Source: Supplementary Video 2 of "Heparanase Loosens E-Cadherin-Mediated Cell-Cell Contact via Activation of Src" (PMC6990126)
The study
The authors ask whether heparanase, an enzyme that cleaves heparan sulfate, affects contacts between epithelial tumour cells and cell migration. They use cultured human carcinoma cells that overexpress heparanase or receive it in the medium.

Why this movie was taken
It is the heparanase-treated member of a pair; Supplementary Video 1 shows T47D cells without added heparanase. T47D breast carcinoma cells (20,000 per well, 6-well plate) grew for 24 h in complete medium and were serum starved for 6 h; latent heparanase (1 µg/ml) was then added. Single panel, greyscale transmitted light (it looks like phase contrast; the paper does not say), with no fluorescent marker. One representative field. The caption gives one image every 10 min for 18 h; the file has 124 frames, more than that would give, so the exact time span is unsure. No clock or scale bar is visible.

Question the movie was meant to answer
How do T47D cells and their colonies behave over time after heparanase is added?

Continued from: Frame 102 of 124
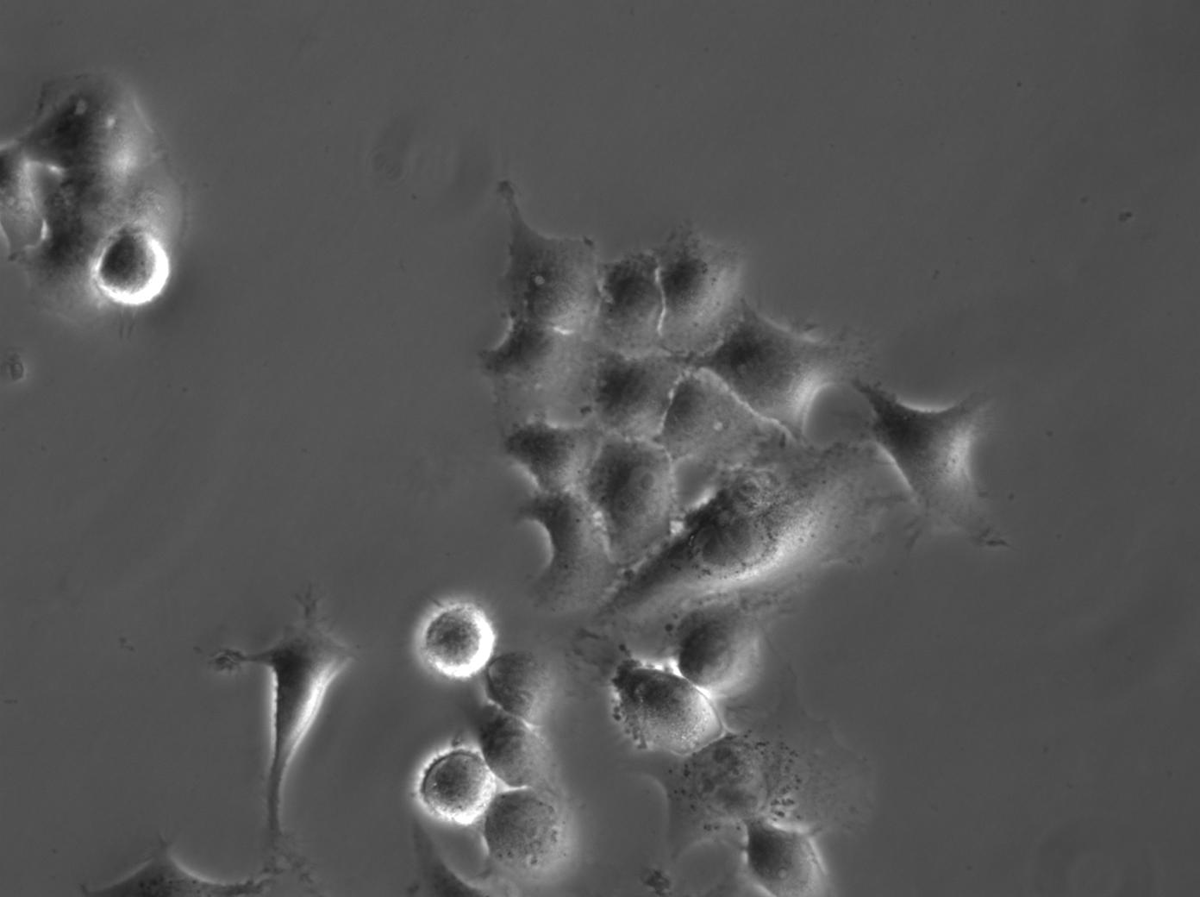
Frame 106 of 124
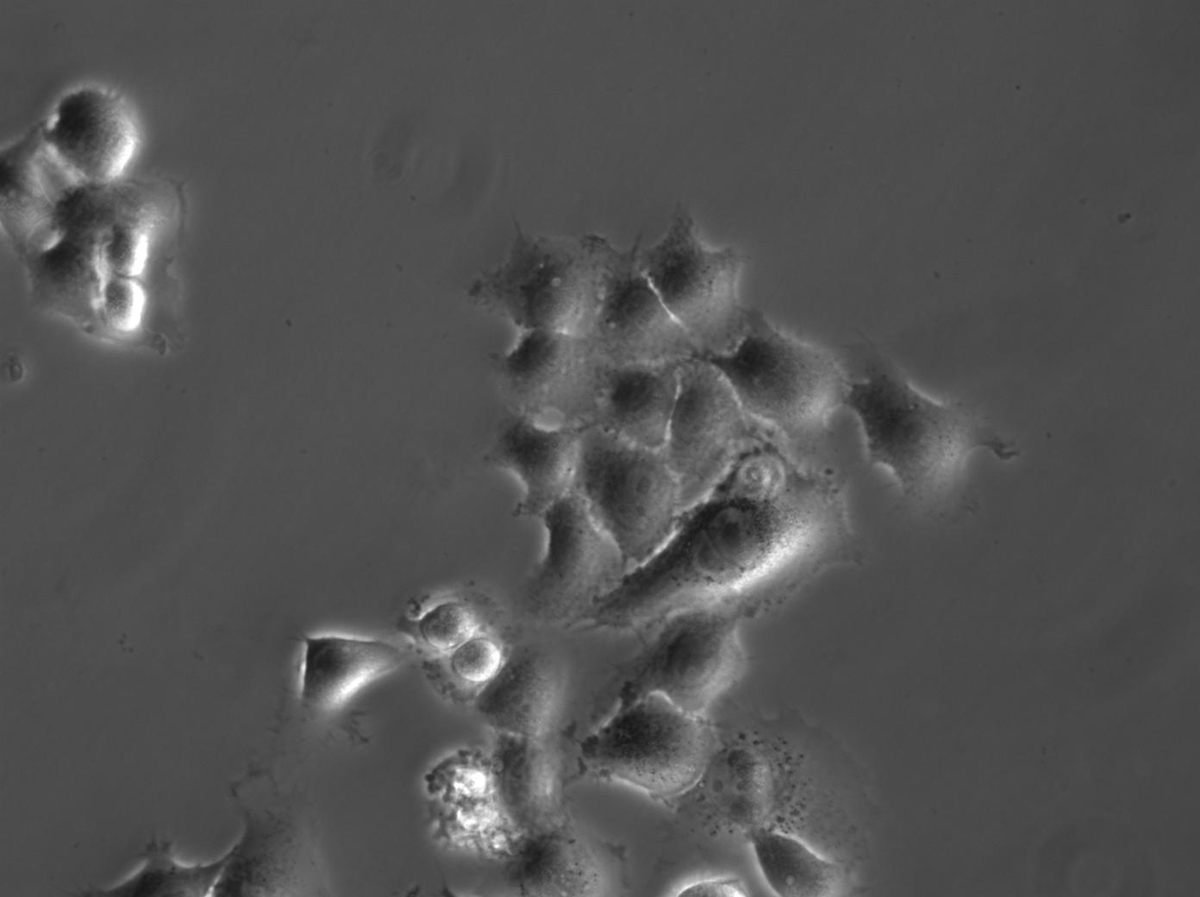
Two of the rounded cells now complete mitosis, confirming the tentative reading at frame 102. The upper outer cell of the former four-cell group elongates at frame 104, as expected of anaphase, and becomes two blebbing lobes by 105. By 106 its daughters are smooth, paired bodies within a thin, flat skirt, so spreading begins before they fully flatten. Its division took only about four frames after rounding, against more than 20 for the slowest upper-flank sphere, so mitotic delay is not general. The upper-left cell blebs violently at 105 and forms two daughters by 106, while the topmost cell there rounds up.

The lower outer sphere breaks into blebbing lobes only at 106; cytokinesis is likely, but death is not excluded.

The lone star-shaped cell withdraws its long tail, then extends a taper that reaches the new daughters by 106, probably by rear contraction and renewed protrusion. The outlying cell also closes up against the island again. Separation remains reversible, and heparanase's share unresolved.

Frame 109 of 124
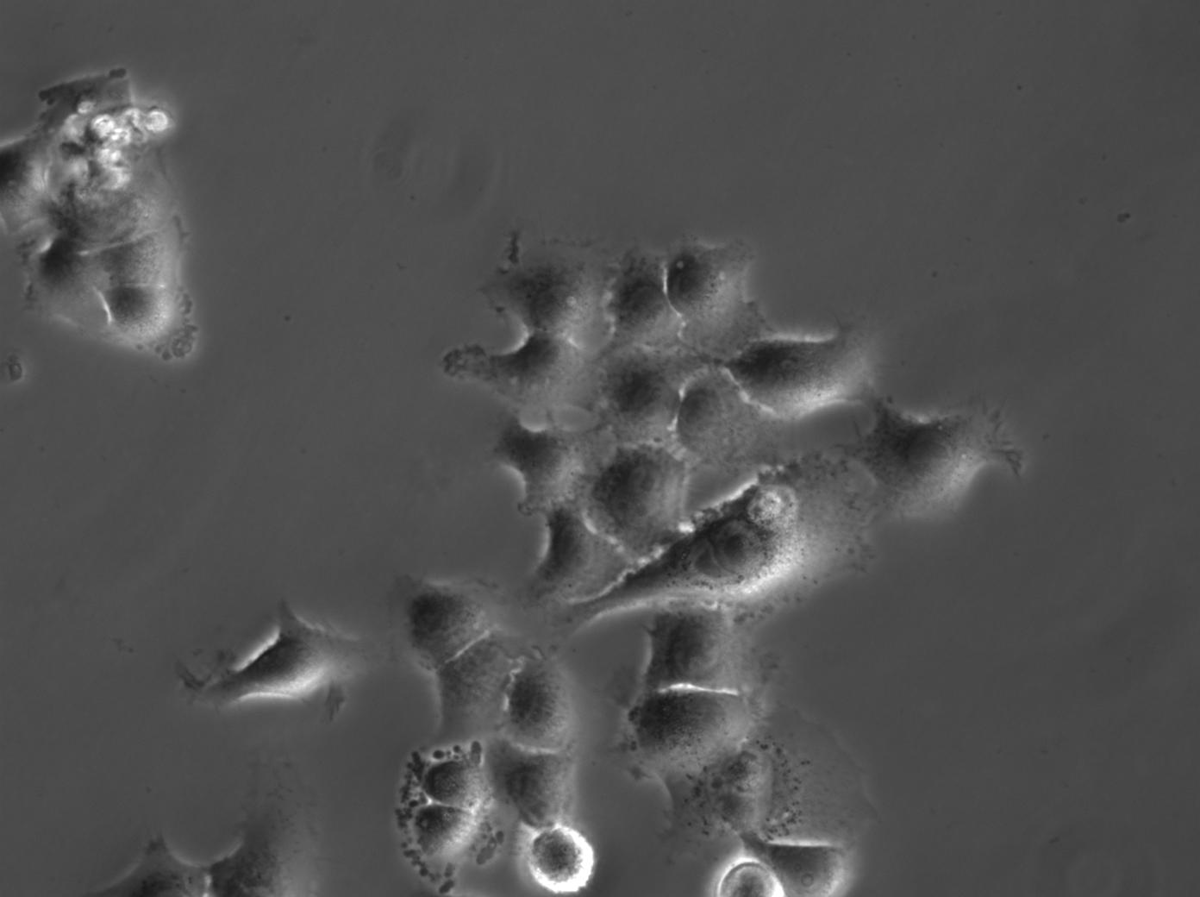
The lower outer sphere was dividing, which settles the death question left at frame 106. Its blebbing lobes resolve into two smooth daughters at 107, and by 109 these flatten against each other along a bright border. Their outer rim carries rounded lobes, probably blebs settling onto the dish as spreading resumes. The daughters above flatten by 107, then share a thin border with each other and abut the inner cells by 109, so the former four-cell group is rebuilding its contacts with more members.

Mitosis continues: another cell at this group's lower end, still tapered at 108, is a haloed sphere at 109. The topmost upper-left cell stays round through 108, then erupts into lobes, probably cytokinesis, though death is not excluded.

The blebbing cell regains a broad, straight border with its upper neighbour. The outlying cell stretches away on a thin tether at 108 but returns by 109, while the lone cell loses contact with the daughters and re-elongates. Post-mitotic adhesion remains effective despite added heparanase; any weakening still needs the control.

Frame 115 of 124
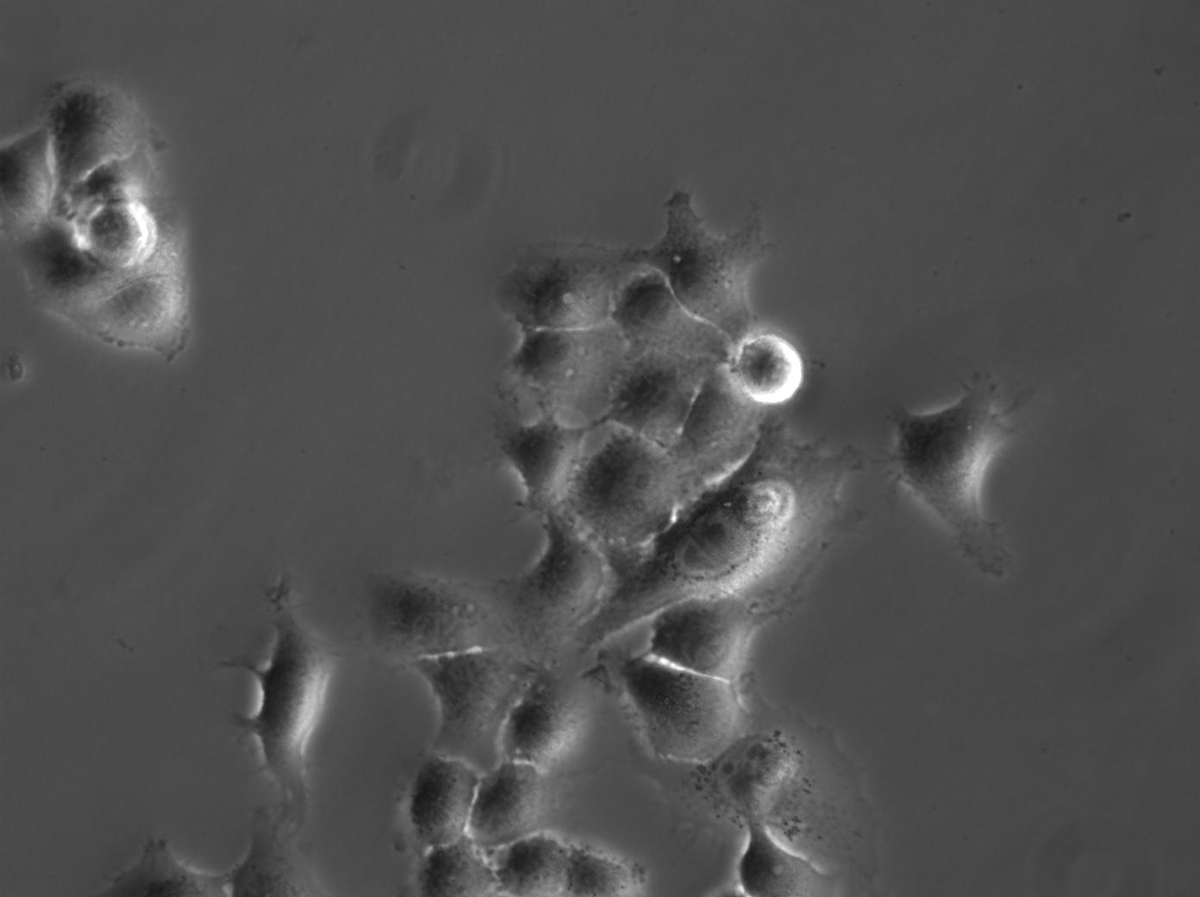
Division and cell separation are happening side by side at the upper flank. The cell there that reached toward the outlying cell shortens from frame 110 and becomes a haloed sphere by 112–113, probably entering mitosis, while the outlying cell loses its visible tether and stands apart through 115. Mitotic retraction of that arm and the outlying cell's own traction could both explain the break, so it is not clear evidence of heparanase-driven scattering.

The sphere at the lower end of the former four-cell group blebs at 112 and flattens into paired daughters among its neighbours by 114, confirming mitosis. The upper-left lobes resolve into two bodies at 110, and one has spread by 112, making division more likely than death. By that same frame another cell there has rounded, and it stays round through 115.

Inside the island, the probably binucleate cell closes much of the gap along its inner side by 113. A lower-flank cell spreads down to meet the former four-cell group by 115. The core is therefore gaining contacts while one peripheral cell leaves; only the control can show whether heparanase shifts that balance.

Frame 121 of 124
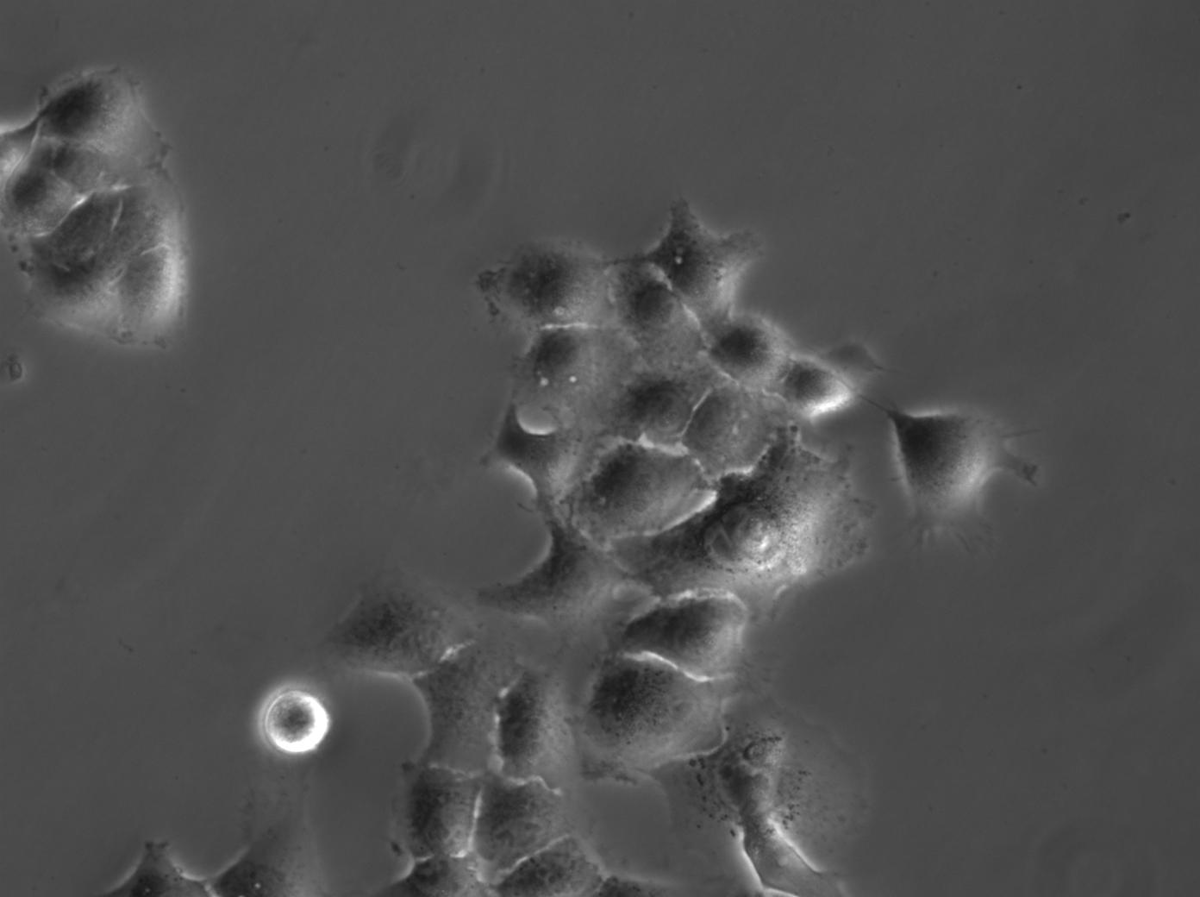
The outlying cell is being re-contacted by two different neighbours. At frame 117 the probably binucleate cell pushes a thin lamella out to meet it, but the sheet draws back by 118. Then the upper-flank sphere, which was in mitosis, stays round through 118, splits into blebbing lobes at 119, and by 121 both daughters have flattened. The inner one borders the colony, while the outer one stretches to meet a fine process from the outlying cell. The break I described at 115 was therefore temporary, although both contacts are thin and their strength unknown.

The upper-left sphere also blebs at 116 and resolves by 118 into cells bordering their neighbours, confirming division. The lone cell narrows, briefly respreads at 118, then becomes a haloed sphere by 120, probably entering mitosis; detachment remains possible.

The probably binucleate cell draws in its long taper by 120 and broadens. The bright strip on its inner side lengthens at 118, then shortens unevenly, fitting another local opening and resealing. Cohesion is again dynamic rather than steadily lost; heparanase's share still needs the control.

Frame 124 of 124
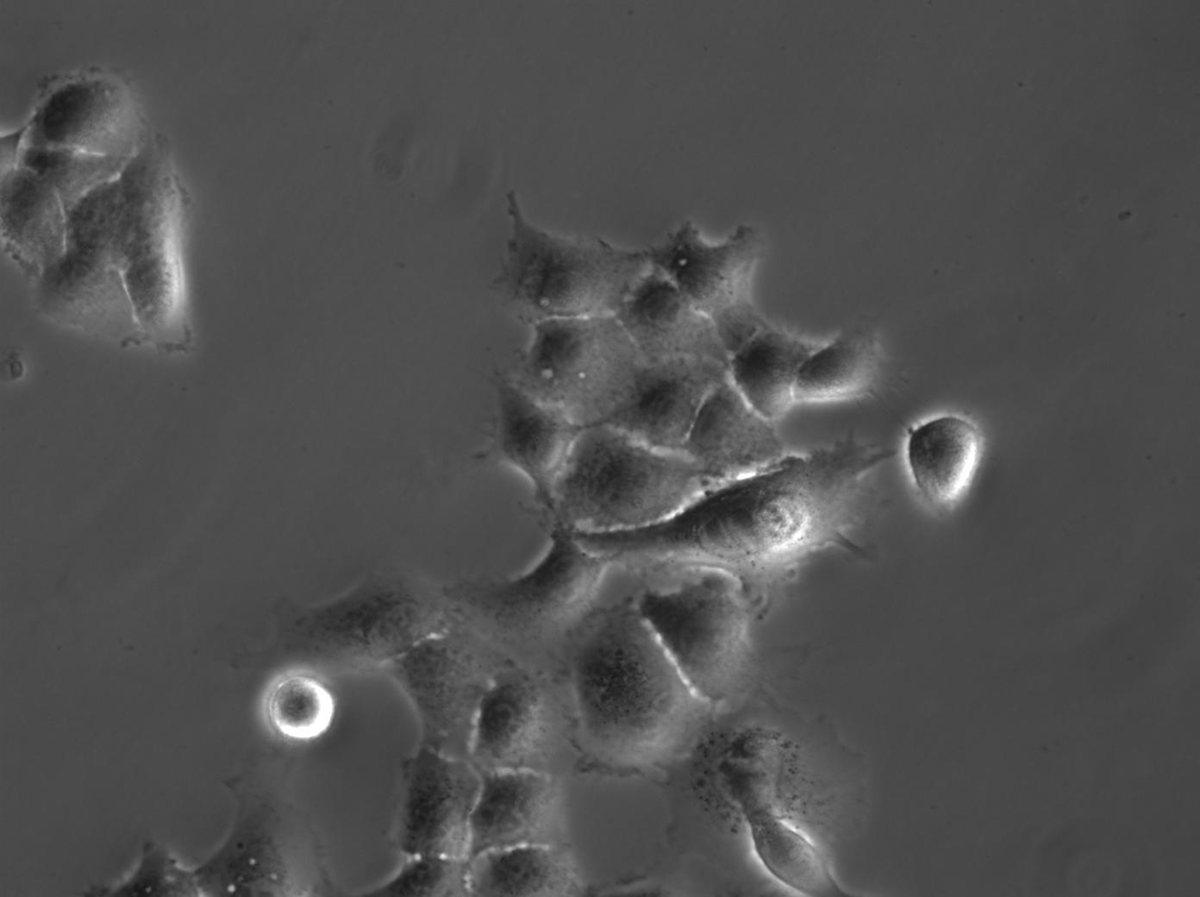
The outlying cell is contracting away from the dividing pair while the island's core stays joined. It narrows to a teardrop by frame 123 and is compact and haloed by 124, perhaps rounding for mitosis. Its contact with the outer daughter, restored at 121, is no longer visible, so that link was brief. The daughters themselves now share a sharp border and stay apposed to the colony.

The probably binucleate cell changes from broad to spindle-shaped and points a taper almost to the outlying cell, though contact is uncertain. Its inner bright strip now runs along most of its length, probably a gap or raised edge opened as contractility narrows the cell. Below it, two cells swivel their shared border without losing it, and on the opposite flank a clear space closes. The lone sphere remains undivided.

The movie ends with motile edges, repeated division and reversible contacts, not general scattering. Whether heparanase increased this turnover requires the untreated movie and replicate fields.

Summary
T47D cells balance cell–cell adhesion against actin-driven protrusion, actomyosin contraction and grip on the dish; mitosis repeatedly resets that balance. At 8.8–10 min per frame (18–20.5 h in total), the main island begins as about thirteen cells with sharp internal borders and already uneven edges (frame 1). By frame 15 colonies spread thin margins, some flat, some studded with blebs. Through frame 51 peripheral cells stretch, separate and meet new neighbours, often keeping fine threads or strands, while the four-cell group stays joined and its seams open and reseal (51–61).

Division then dominates. Three upper-flank neighbours round by frame 65 and divide at 72, 76 and 88; the four-cell group follows from frame 94 to 109. Rounded cells lose their spread margins, then bleb, divide, flatten and regain borders, usually within a few frames. By frame 124 the island is larger, through division and by meeting the lower colony; its core is continuous, and one outlying cell stands compact and apart. Adhesion molecules and signalling are not visible.

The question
After heparanase addition, T47D colonies remain motile and proliferative, with contacts that are repeatedly lost and remade, mainly at their edges. Peripheral cells elongate, separate and reattach (frames 38–54, 109–124), and seams open reversibly (51–61, 121–124). Against general scattering, daughters re-form borders (74–90, 106–109) and the core stays joined at 102 and 124.

The untreated movie looks different. Its colonies stay compact and no cell becomes a free spindle or leaves, although they too divide, bleb at their margins and merge. Colony area divided by its convex hull averages about 0.83 early and 0.72 late with heparanase, against 0.95 and 0.88 without, and colony outlines overlap less six frames later (0.81 against 0.89). This fits looser, more mobile edges with heparanase. But the treated field was already less compact at its first frame (0.86 against 0.92), holds one large island rather than several small ones, and is a single field. The pair therefore supports an association, not a cause; replicate fields matched for colony size are needed.

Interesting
1. Neighbouring cells enter mitosis together (frames 61–73 and 94–109). Untreated colonies do the same (for example two neighbours at about frame 40 and two at about frame 100 of that movie), so heparanase is not required. Shared lineage, or feeding before serum starvation, could align their cycles. Lineage tracking with a FUCCI reporter would test this.

2. Mitotic rounding shortens during the movie. Seven main-island cells that divided between frames 14 and 88 stayed round for about 8–24 frames; eight divisions after frame 94, in the main island and the upper-left colony, took about 3–7. Most untreated divisions took roughly 2–6 frames, though one untreated cell stayed round for over 20 without dividing. Slow spindle assembly after starvation, a local lineage defect or a passing effect of treatment could explain this. I am confident of the difference in this field, not of its cause. H2B and tubulin imaging with brief checkpoint inhibition, with and without heparanase, could test it.

3. One round, ringed body can be followed through most of the movie. It begins as a granular body beside a rounded cell at frame 1, stays against that cell's inner daughter, then passes to the probably binucleate cell and lies over it by frames 101–124. It is therefore probably a shed fragment or small dead cell, carried on the surface or later engulfed, rather than a vacuole. The binucleate cell is the broad-lamella cell of frame 1, where two nuclear outlines are already visible, so binucleation came before filming began. Confocal imaging with membrane, DNA and lysosomal markers would show whether the body is inside.

